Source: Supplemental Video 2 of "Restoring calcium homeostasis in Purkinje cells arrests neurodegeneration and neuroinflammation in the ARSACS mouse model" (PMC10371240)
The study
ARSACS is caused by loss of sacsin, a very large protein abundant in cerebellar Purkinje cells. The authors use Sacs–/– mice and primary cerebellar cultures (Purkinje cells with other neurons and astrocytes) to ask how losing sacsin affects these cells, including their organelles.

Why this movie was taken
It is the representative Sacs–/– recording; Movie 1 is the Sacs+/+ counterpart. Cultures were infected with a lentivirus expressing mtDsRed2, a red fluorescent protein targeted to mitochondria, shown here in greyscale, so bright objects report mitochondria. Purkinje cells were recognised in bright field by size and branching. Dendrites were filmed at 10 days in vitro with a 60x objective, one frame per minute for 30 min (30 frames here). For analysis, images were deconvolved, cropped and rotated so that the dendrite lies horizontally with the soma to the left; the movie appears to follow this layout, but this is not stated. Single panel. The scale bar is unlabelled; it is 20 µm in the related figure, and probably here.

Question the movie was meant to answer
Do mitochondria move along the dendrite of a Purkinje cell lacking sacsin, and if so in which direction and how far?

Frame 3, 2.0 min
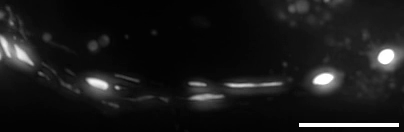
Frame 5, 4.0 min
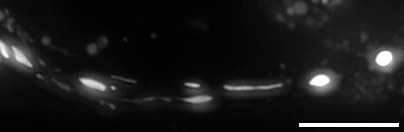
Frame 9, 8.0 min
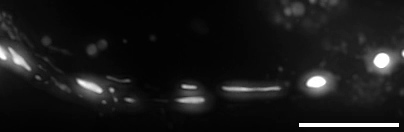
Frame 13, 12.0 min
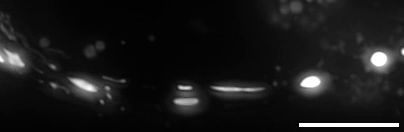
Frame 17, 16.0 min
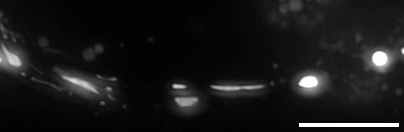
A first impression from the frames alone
A hair-thin link leads the spindle mitochondrion somaward; when it vanishes, the spindle rounds up and parks. Seen: at 2-6 min and again at 9-11 min, a very thin tail runs from the spindle's somaward end toward the dim mitochondrion. At 4 and 10 min the two together look nearly continuous over about 10 µm. While the tail is visible, the spindle advances by about 4 µm or more in the raw view. The tail is gone at 12 min. From 12 to about 21 min the spindle is plumper, flat on the side facing the short rod, and almost stationary. It moves again from about 22 min as it lengthens and thins. The notes record the tail, its loss and the later thinning separately, but not the match between tail, shape and movement. Inference: the thread could be a thin tubular extension of the matrix carrying tension, whose release or breakage lets the spindle relax. Established knowledge: thin matrix-containing mitochondrial nanotunnels and motor-pulled tubules have been described in other cells. An out-of-focus tail or ordinary overlap remains possible.

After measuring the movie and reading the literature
Mitochondrion's thin tail vanishes; movement link not shown
In one nerve-cell branch lacking sacsin, one mitochondrion shows a hair-thin tail for ten minutes, loses it within a minute and then pauses and fattens, but it also moved and thinned without the tail, and a normal cell shows a similar thin strand that also vanishes.

The tests that a pulling tail most needs, cutting it and showing that it is one continuous membrane, cannot be run on this movie. Those that could be run came out mostly against pulling. Everything below is one mitochondrion in one cell.

What is seen is a hair-thin tail on the left, presumed soma side, of a fat spindle-shaped mitochondrion. It is detected in 10 of 10 frames from 3 to 12 and in 0 of the other 20. A synthetic thread of similar strength added to the later frames is recovered, so the loss is real, though a much fainter residue could remain. The tail is nearly continuous with a dim neighbour in 5 of its 10 frames. At frame 12 it hangs from the spindle alone, and a minute later it is gone. I had thought the neighbour shortens whenever the link opens. It is short at frames 8, 9 and 12, but it is also long while unlinked at frames 1-4 and short while linked at frame 10, so that does not hold as a rule.

The spindle then pauses: under 1 pixel in frames 13-22, after 17 pixels with the tail. The pause is relative to 4 of 4 neighbours, although the window was chosen after seeing it and p is 0.03-0.10. Against traction, the spindle moved before the tail and moved 11 pixels in frames 22-30 without one. Its speed during the tail is not significantly above that of any of the 4 references. Aspect ratio is unrelated to tail strength: the first rounding came as the tail appeared, the later fattening was gradual, and the spindle thinned again without a tail. Focus or orientation may contribute, as the spindle dims while it widens.

Distances need halving if, as it appears by eye, the Figure 1B kymograph is this whole movie; the bar is then about 10 um. The paper counts the shared leftward motion as retrograde, and the passages and figures I read do not mention the tail. Its dendrite EM in Figure 2E is reported as normal.

The wild-type movie shows a thin dim strand at frames 19-29, largely gone by frame 30, so nothing here points to sacsin. Tails that extend and retract or break are described in cell lines, and strands joining mitochondria before fission in cortical neurons. What is left is one more example, in a Purkinje culture, with a pause that coincides once. Its cause is untested.

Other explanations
(1) Tail under tension leads the spindle; its release causes rounding and parking: about 7%. For: pause timing; neighbour short at frames 8, 9 and 12 when the link is open. Against: movement and thinning without a tail; neighbour long while open at frames 1-4 and short while linked at 10; broadening spread over about 5 min; no shape correlation.
(2) A separate thin mitochondrion or strand overlapping end to end, then moving away: about 20%. For: at frame 9 the thread has gaps at both ends; wild-type has similar long dim strands. Against: at frames 10-12 it joins the spindle tip, and at 12 only that.
(3) Focus or axial movement: about 8% for the thread's loss; a plausible contributor to spindle width. For: spindle peak falls 200 to 156 as area rises 126 to 183 over frames 12-17, and the background blob pair changes sharpness at 12-14. Against: nearby rods keep FWHM 4.0-4.8 px over frames 12-20, the thread vanishes in one frame, and maximum projections were used for the kymographs (whether the movie is one is not stated).
(4) Tail merely coincident with other causes of the remaining behaviour: about 5%.
Separately, a shared bulk movement or drift underlies part of the leftward motion whichever of these holds (about 80%).

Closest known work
Nearest opened: PMC10998583 (passages): thin tails protrude from a bulkier mitochondrial body and retract or disconnect; the body grows rounder as the tail extends. Same: body-tail form, loss of tail, rounding during growth. Differs: cell lines, outer-membrane label, optogenetic force.
PMC4700525 (opened by passages): 'mitochondria-on-a-string', teardrops joined by thin membranes up to 5 um, broader ones containing matrix; in live cortical neurons the strand precedes fission, about 15 s in wild type, >2 min in Alzheimer-model neurons, >5 min with an inhibitor. Same: strand joining mitochondria in neurons, lasting minutes. Differs: no Purkinje dendrite, no sacsin, no pause. Here the 1 min interval cannot resolve a 15 s event, and the wild-type movie also shows a lasting strand, so delayed fission in Sacs-/- cannot be claimed.
PMC7478960 (opened by passages): motor-driven dynamic tubulation, extension and retraction; cites nanotunnels in heart.
Abstracts only: PMC6513570 (muscle nanotunnels), PMC5179924 (reduced Drp1 fission in ARSACS cells).
Left as new: one example in a Sacs-/- Purkinje culture, and one coincident pause.

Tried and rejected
My first report said the neighbour is stretched when linked and compact when not; the count rejects this as a rule (exceptions at frames 1-4 and 10). Lagged correlations of spindle step with thread strength were -0.27 to -0.40 from lag -4 to 2, with no preferred order; distal oval (-0.43) and second oval (-0.41) slow just as much with the thread. Background drift: the blob pair gave about -7 px, but the left blob and small dot lost lock (NCC to 0.03) and were dropped. Long-rod centre was unreliable early because its segmentation changed length. Vertical FWHM gave the same trend as aspect ratio (6.4, 8.3, 7.0 px for frames 3-12, 13-22, 23-30). The wild-type ridge-run measure proved non-specific and is used only with the images.

